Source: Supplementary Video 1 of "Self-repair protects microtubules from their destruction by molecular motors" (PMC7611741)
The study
The authors use purified proteins in flow chambers, without cells, to study the interplay between microtubules and moving molecular motors (kinesins and dyneins). In a gliding assay, motors are fixed to the glass and, when ATP is supplied, propel microtubules across the surface.

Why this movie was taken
It shows two kinds of microtubule stabilised along their whole length, on a layer of human kinesin-1. Left panel: microtubules treated with taxol. Right panel: microtubules assembled with GMPCPP, which keeps tubulin in a state resembling GTP-bound tubulin. Microtubules carry 20% fluorescent tubulin and appear white on black; the motors are not shown. Epifluorescence, 20x objective, wide field, one image every 5 s for 15 min (181 frames); the printed clock runs from 00:00 to 15:00 min:s. In the matching figure, time 0 is the addition of ATP. Scale bar 100 µm.

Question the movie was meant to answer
How do the position, number and length of microtubules in each panel behave over 15 min on the kinesin-1 surface?

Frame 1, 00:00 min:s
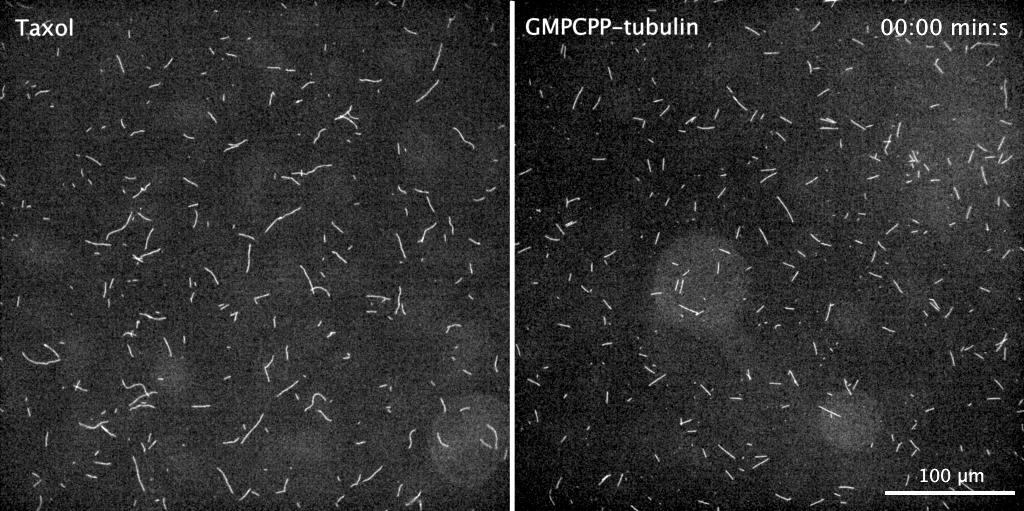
Each filament is a microtubule, a hollow tube of αβ-tubulin dimers, held against the glass by a layer of human kinesin-1. In cells, kinesin-1 uses ATP to step toward the microtubule's plus end. Here the motors are anchored, so their steps should push the microtubules along with the minus end leading, in other work typically at several hundred nanometres per second. Unprotected GDP-tubulin lattices fall apart from their ends. Taxol prevents this by strengthening contacts between dimers, and GMPCPP by hydrolysing so slowly that the tubulin stays GTP-like. The experiment probes whether lattices stabilised along their whole length survive while many motors work on them, or lose tubulin, break or detach.

At time zero, both populations lie scattered in all directions, in focus and so presumably bound to the motors. A typical isolated microtubule is about 7-8 µm long in either panel, but the taxol population has a tail of long filaments reaching about 30 µm, many of them bent or crossing, whereas few GMPCPP microtubules exceed 20 µm. The GMPCPP microtubules are also straighter and slightly more numerous, which fits the ready nucleation and greater stiffness known for GMPCPP lattices, although shearing during handling also affects length. A single frame cannot show gliding, so these positions, numbers and lengths are the baseline.

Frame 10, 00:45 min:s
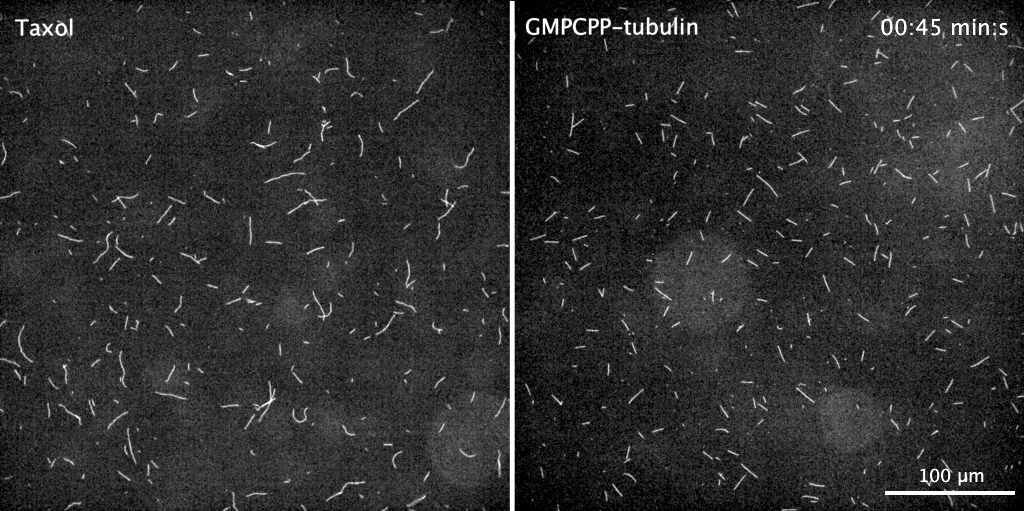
Kinesin-1 is now propelling both populations. Microtubules slide lengthwise, already displaced within the first 10 s and moving at a steady pace. Filaments I can follow in each panel travel about 20 µm in 45 s, or roughly 0.4-0.5 µm/s, in the range expected for ATP-fuelled kinesin-1. Neighbours head in different directions along their own axes, so the motors, not fluid flow, are driving them. The minus end presumably leads, though polarity is unmarked.

The taxol microtubules steer along curved paths, and one S-shaped filament bends into a U. Their leading tips are probably flexible enough to be redirected by thermal motion before the next motor binds. GMPCPP microtubules mostly stay straight and hold their heading, supporting the stiffness difference suggested earlier. Microtubules also cross and keep going.

Filaments followed through the interval keep their length, and numbers look similar, so 45 s of motor stepping has caused no visible tubulin loss, breakage or widespread detachment in either lattice.

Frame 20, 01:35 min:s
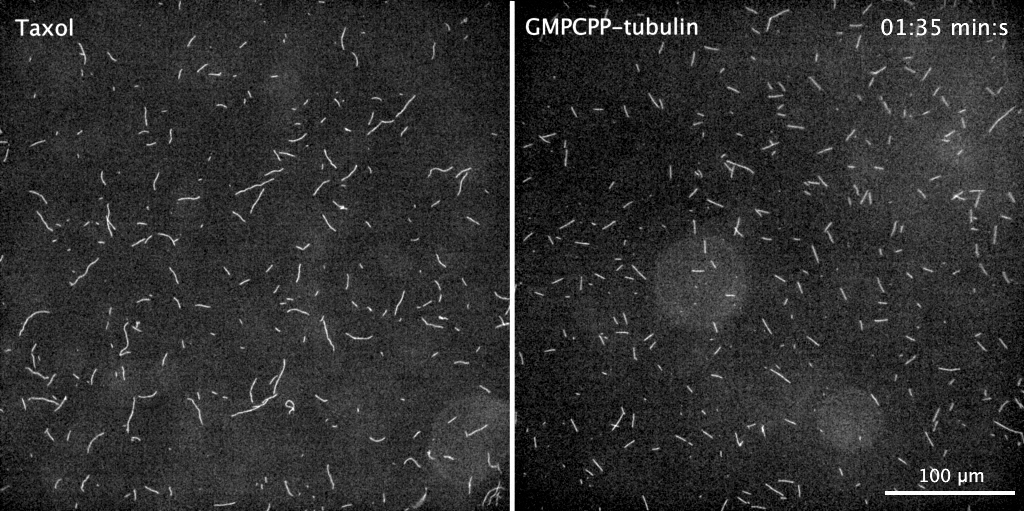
Kinesin-1 keeps pushing both populations without visibly taking their lattices apart. A long taxol microtubule of about 30 µm slides roughly 24 µm along its own axis in these 50 s, about 0.5 µm/s, so motor speed has not changed, and it keeps its length. Overlapping taxol microtubules that formed a star also slide apart along their own axes into a drawn-out chain, so their crossings are passing encounters rather than lasting bundles.

The earlier U-shaped taxol microtubule, about 26 µm long, now steers through a tight turn. Its leading tip swings over and crosses its own shaft by about 01:20, while the rest slides along the same track, so the small loop is the path it is gliding along. It looks almost stationary because the path doubles back; its tip is not stuck. Elsewhere the leading tip of another taxol microtubule really does stop, at about 01:20. The motors behind keep pushing, and by 01:35 its shaft is bunching up behind the fixed tip, probably because something on the surface, perhaps an inactive motor, has caught it.

GMPCPP microtubules still glide mostly straight. Numbers and typical lengths look similar to before in both panels.

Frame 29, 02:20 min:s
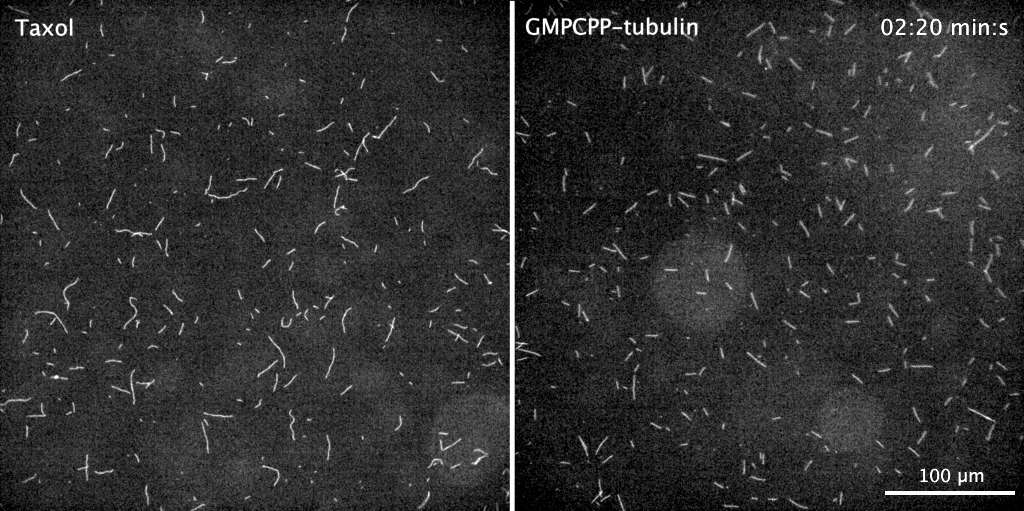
Kinesin-1 carries the looped taxol microtubule out of its loop along the path its tip has laid. The filament passes from a question-mark shape at 01:50 to a wave by 02:00, and each bend stays in place on the glass while the body slides through it. Its tip covers about 10 µm between 02:00 and 02:20, roughly 0.5 µm/s, so it is gliding at full speed and no snag is needed to explain the loop.

The snagged taxol microtubule behaves differently. Its leading tip stays fixed while the motors bunch the rest into a bright, compact spot by about 01:45. The spot then opens into a ring by 02:10 and a hook by 02:20, still tethered at the tip. Its brightness came from overlapping lattice, so compaction is reversible and has not visibly destroyed the filament.

Freely gliding taxol microtubules hold their pace: one about 25 µm long advances roughly 20 µm in 45 s, with no clear shortening. GMPCPP microtubules still glide mostly as straight rods, slightly blurred by focus at the end. Neither population shows a clear overall loss of number or length.

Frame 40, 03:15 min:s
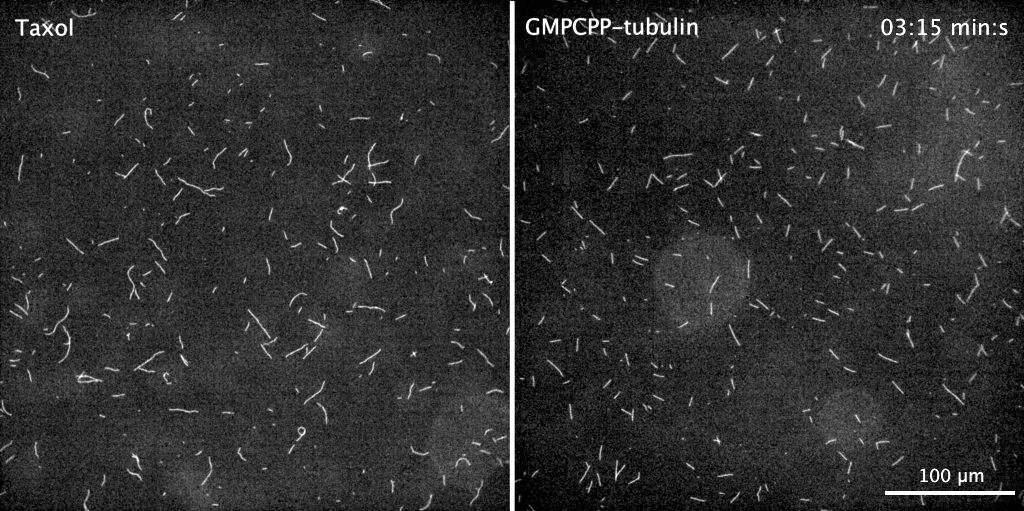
Kinesin-1 still drives both populations at a steady pace, and it winds the snagged taxol microtubule up a second time. The hook bunches back into a bright compact spot by 02:40, stays compact for about 15 s, then loosens into a small ring by 03:05. Its leading tip does not move while this happens. That is direct evidence for a local hold at the tip, with active motors pushing the free part until it buckles; a defective motor could be the anchor, but motors are not visible.

The wavy taxol microtubule that escaped its first loop turns again. Its tip bends back from about 02:25, curls over by 03:00 and closes a second loop with the rest of the filament trailing, all while gliding. Two loops in three minutes suggest that this lattice, or the way motors steer its tip, favours tight turning.

Unhindered taxol microtubules are unaffected: two, about 27 and 22 µm long, each advance roughly 25 µm in 55 s (about 0.45 µm/s) without measurable shortening, so motor stepping has not visibly stripped their ends. GMPCPP rods, back in sharper focus, glide on without coiling, as expected if stiffness resists buckling. Numbers remain broadly similar in both panels.

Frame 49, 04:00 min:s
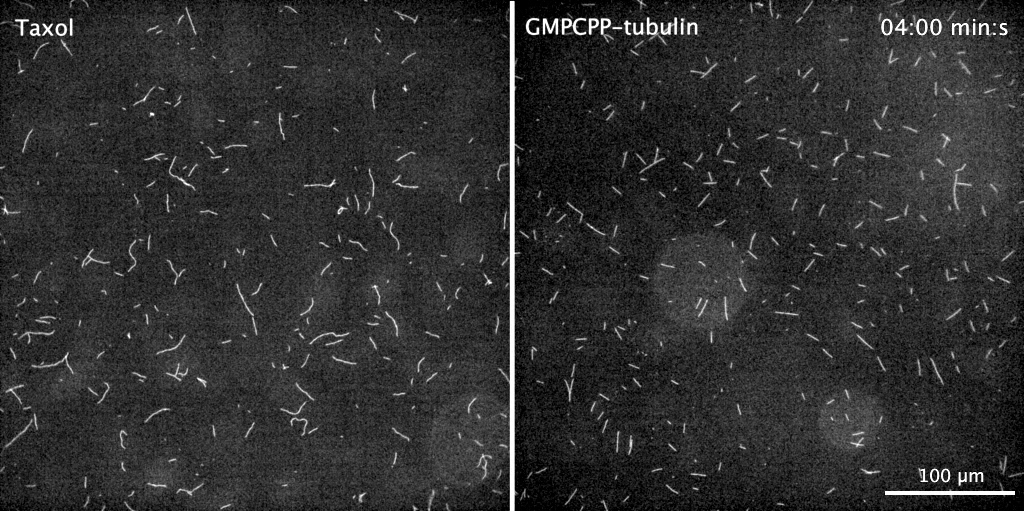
Kinesin-1 keeps winding and releasing the same snagged taxol microtubule. It tightens from a ring to a bright compact spot by about 03:20-03:30, stays compact until about 03:50, and is a small hook again by 04:00, always tethered at its fixed leading tip. With its earlier compaction at about 02:40, this gives a rough cycle of 50 s: motors probably push the free part into a coil until it is steered open and bunches again.

The other looped taxol microtubule glides straight through its own loop. Its tip emerges by 03:30, and the rest follows into a zigzag by 03:50 and an angular wave by 04:00. It was never held, so a loop alone does not show a snag; a fixed tip does.

A straight taxol microtubule about 27 µm long glides roughly 21 µm in 45 s and keeps its length. It looks longer at 04:00 only because it meets another end to end; this is probably alignment by chance, not annealing. GMPCPP rods still glide without coiling. Neither population shows clear breakage, shortening or overall loss.

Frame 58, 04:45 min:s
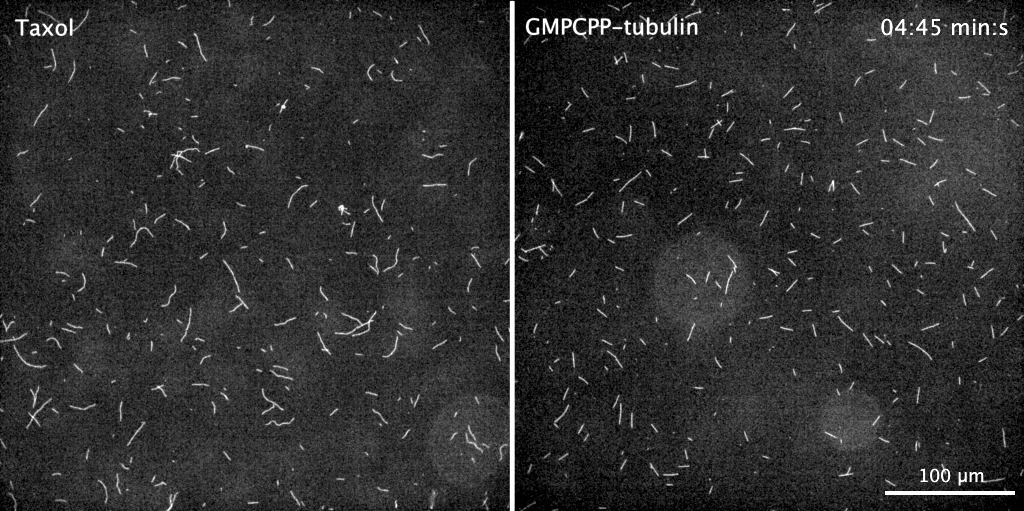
Kinesin-1 again winds the snagged taxol microtubule into a compact coil. The microtubule stays a hook until about 04:20, then tightens by 04:30 and remains bright at 04:45, still at the same fixed point.

A second taxol microtubule, about 21 µm long and gliding straight until now, is caught in the same way. Its leading tip stops at about 04:25, the shaft behind bulges by 04:35, and by 04:45 the rear is gathering into a bright knot while a short straight arm still points to the fixed tip. Short neighbours cross it at the time, but the front stops and the back keeps coming, as expected when motors push against a held tip.

The former zigzag straightens into a shallow wave and glides on at normal speed, its bends staying in place while the body slides through them. The two taxol microtubules aligned end to end still travel in tandem; their front advances about 21 µm (roughly 0.47 µm/s). Others converge into crossings, including a star, without obvious fusion. Shared heading alone cannot show whether the pair has joined.

GMPCPP rods still glide mostly straight and uncoiled. Overall number and length remain similar in both panels, so nearly five minutes of motor work has not visibly eroded either lattice.

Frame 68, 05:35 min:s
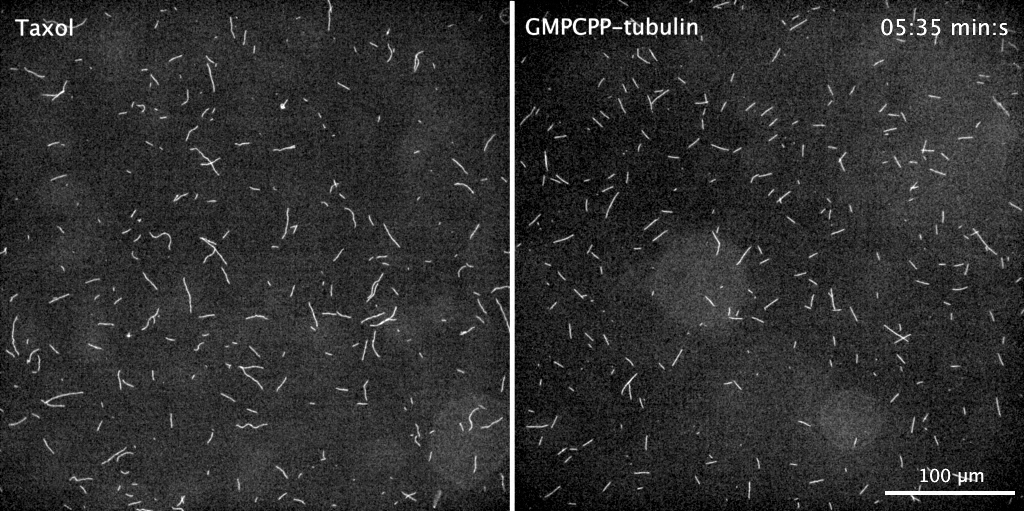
Kinesin-1 pulls the first snagged taxol microtubule free after nearly four minutes. Several short microtubules glide in and cross the bright knot from about 04:40. The knot loosens by 05:10, and by 05:20 an extended, curved filament lies there and then glides off, while the short neighbours leave in their own directions. At least two of these short ones can be followed into the knot beforehand, so they were passing and are not debris from a break. The hold was therefore long but reversible, and coiling for minutes did not visibly destroy this lattice. Whether the crossings helped dislodge it is a guess.

The second knot, with its short arm and fixed tip, stays compact through 05:35. The earlier taxol star also spreads into a simple crossing as its members slide on, which argues against permanent bundling. A freely moving taxol microtubule about 26 µm long advances roughly 23 µm in 50 s (about 0.47 µm/s) with unchanged length. GMPCPP rods still glide nearly straight, crossing without coiling. Typical lengths and numbers remain similar in both panels, with no clear net loss.

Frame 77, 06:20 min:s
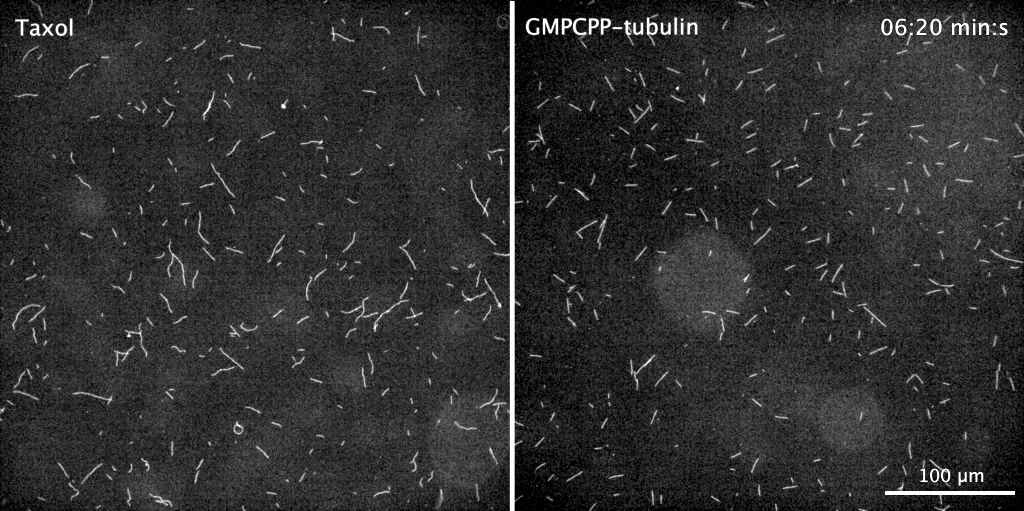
Kinesin-1 drives the wavy taxol microtubule, at normal speed, into another tight turn. Its tail advances about 0.44 µm/s up to about 05:40; then its tip bends back, forms a hook by about 06:00 and meets the shaft, and the rest slides into the circle, closing a ring about 7 µm across by 06:20. The filament's contour is still about 26 µm, longer than one turn of the ring, and its total fluorescence is unchanged, so it has bent and overlapped without visible tubulin loss. No part of it stops, so steering of a flexible tip, or a lattice that tends to curve, explains the ring better than a snag. This is its third loop.

The bright knot with the fixed tip stays in place throughout, briefly opening a small hole near 06:00, as expected for a filament held at its front.

Elsewhere the motors keep their pace: a taxol microtubule about 27 µm long advances roughly 21 µm in 45 s (about 0.47 µm/s) with no clear shortening. Two crossed taxol microtubules slide apart by about 06:10. GMPCPP rods briefly meet in a star-like crossing near 06:00-06:10, then begin to spread, and none visibly coils. Neither population shows a clear net loss in number or length.

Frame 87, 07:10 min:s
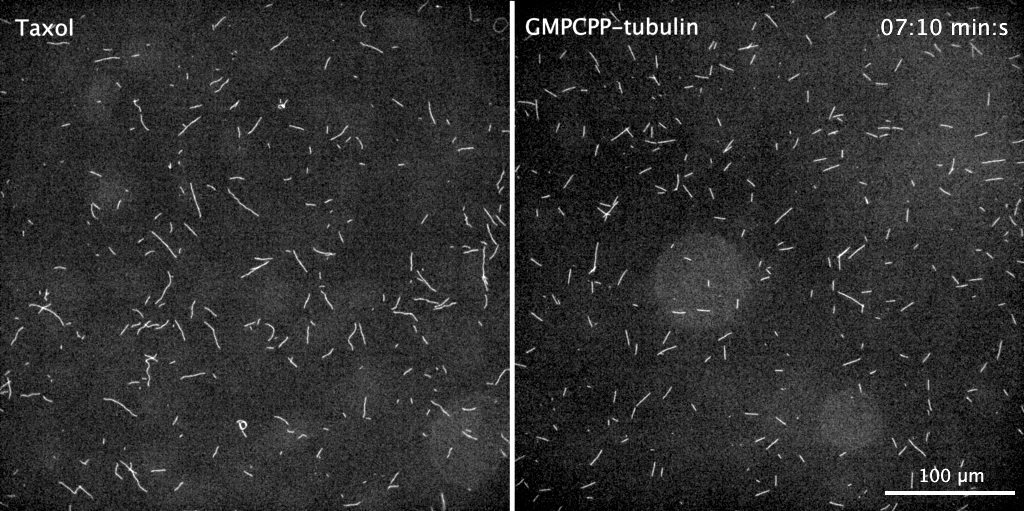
Kinesin-1 keeps the ring-forming taxol microtubule turning within a few micrometres. It opens into an S by about 06:30, its tip now curving the opposite way, and closes into a new loop by 06:50-07:10. Because the sense of bending switched, a fixed curve in the lattice cannot be the whole explanation; steering of a flexible tip must contribute. The straight filament that touches the loop from about 06:50 is a separate microtubule gliding across it: it was already approaching from one side while the S was open.

The bright knot with the fixed tip is compact through 06:45, then loosens into a small loop by 06:55 without leaving, so its brightness probably came from overlapping lattice that is still largely intact.

Freely moving neighbours are unaffected. A taxol microtubule about 29 µm long advances roughly 22 µm in 50 s (about 0.45 µm/s) without measurable shortening, and a branched-looking taxol pair slides apart into two filaments. GMPCPP rods converge into another star-like crossing by 07:10, but none visibly coils. Numbers and typical lengths stay broadly similar in both panels.

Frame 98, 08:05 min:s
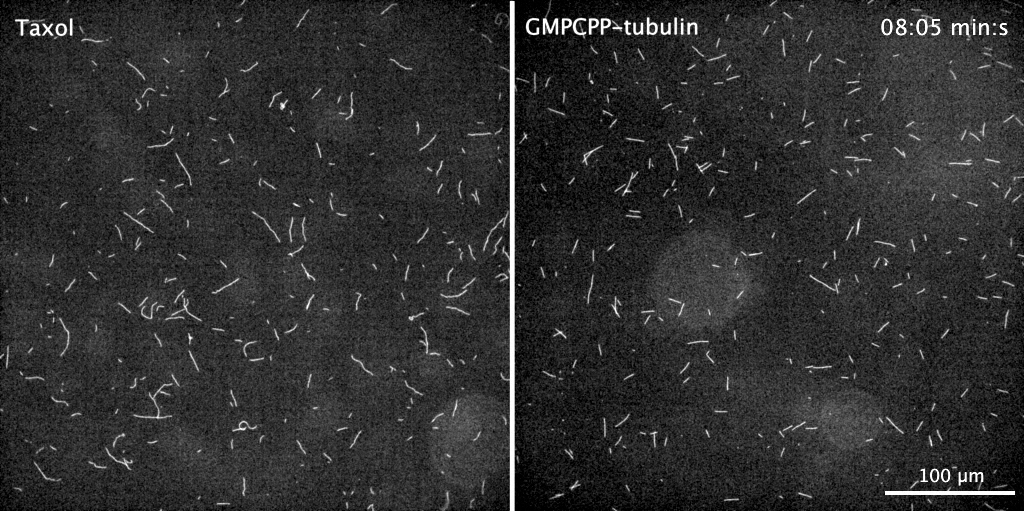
Kinesin-1 keeps the ring-forming taxol microtubule turning while neighbours glide across it. It tightens into a clean ring about 6 µm wide, and the straight microtubule that crossed it draws clear by 07:55 at about 0.4 µm/s. Then the ring's own tip leaves the circle on one side and starts to curve the opposite way by 08:05. A second straight microtubule slides in beneath it from the other side, so only one of the two arms seen at 08:05 belongs to the ring. The filament is thus still moving along its length, and its staying near one spot reflects tight turning more than a hold.

The bright knot with the fixed tip also stays put. At about 07:55 a third taxol microtubule is caught: its front stops and by 08:05 its shaft is bunching behind.

Unhindered taxol microtubules hold speed and length: two, about 30 and 27 µm long, each advance roughly 26 µm in 55 s (about 0.47 µm/s) without measurable shortening. The GMPCPP star also disperses, the rods gliding apart without coiling. Numbers remain broadly similar in both panels, so after eight minutes motor stepping has not visibly depleted either lattice.

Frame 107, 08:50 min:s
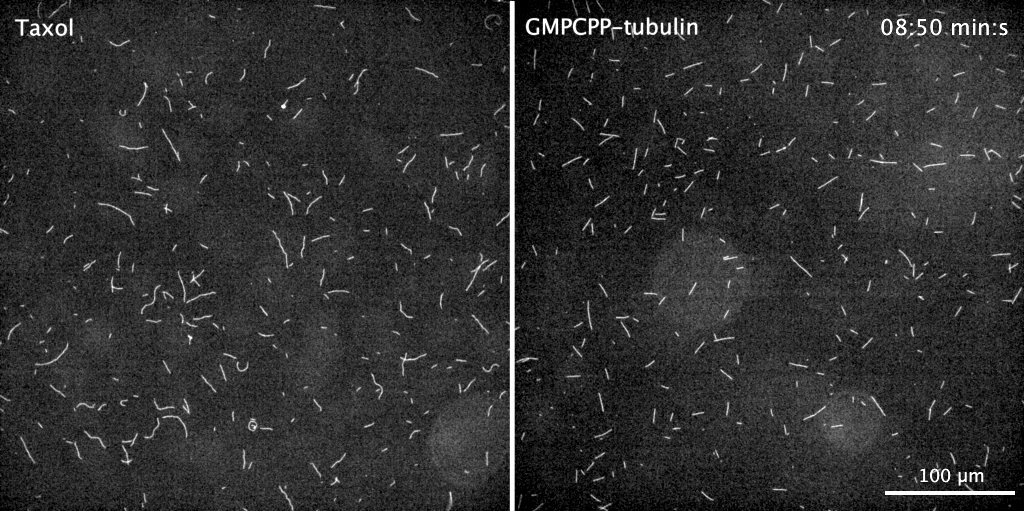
Kinesin-1 keeps a third taxol microtubule wound up behind its caught tip. The shaft gathers into a bright compact spot by 08:10 with a short arm running to the tip, which does not move; it is still bright and bent at 08:50, so this hold has lasted nearly a minute.

The ring-forming microtubule passes through a figure of two adjoining loops at 08:20, the second curving the opposite way from the first, and is wound into a loose spiral by 08:50, about 10 µm from where it began. The straight arm beside it is the neighbour that slid in beneath, now leaving on the far side. A filament that keeps threading from one loop into the next is being driven along its length and is not held at one point. The oldest knot, fixed at its tip, remains compact.

A free taxol microtubule about 30 µm long advances roughly 21 µm in 45 s (about 0.47 µm/s) with unchanged length. Others meet in a new star-like crossing, probably a passing encounter like earlier ones. GMPCPP rods form temporary angular crossings but none visibly coils. Overall numbers and lengths remain similar in both panels, so coiling still reflects bending rather than visible lattice loss.

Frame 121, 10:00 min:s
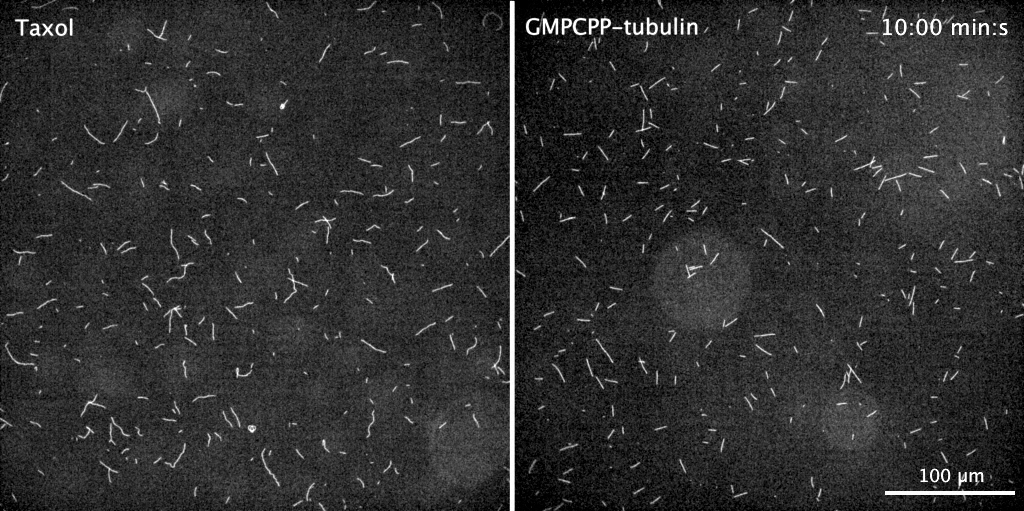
Kinesin-1 drives one curved taxol microtubule, about 17-18 µm long, around a tight circle without stopping it. Its U-shaped arc opens upward at 08:50, then to the right, downward and to the left, and faces upward again at about 10:00. It has turned once in roughly 70 s around a circle about 10 µm wide. That is about 0.4-0.5 µm/s along its path, near normal gliding speed, so this filament is not snagged. A lasting curve in the lattice or repeated steering of its tip could produce this.

The third snagged taxol microtubule is released. Its coil opens into a loop by 09:00, its tip starts to move at about 09:10, and by 09:20 the straightened filament glides on in its original direction after a hold of about 70 s. The oldest knot stays held at its tip. The small ring stays in place but winds from a loose spiral into a tight double coil by 09:20, so its filament is still being driven round.

Two taxol microtubules of about 30 and 26 µm each glide roughly 30 µm in 70 s without clear shortening. GMPCPP rods cross and separate without coiling. Numbers remain broadly similar in both panels.

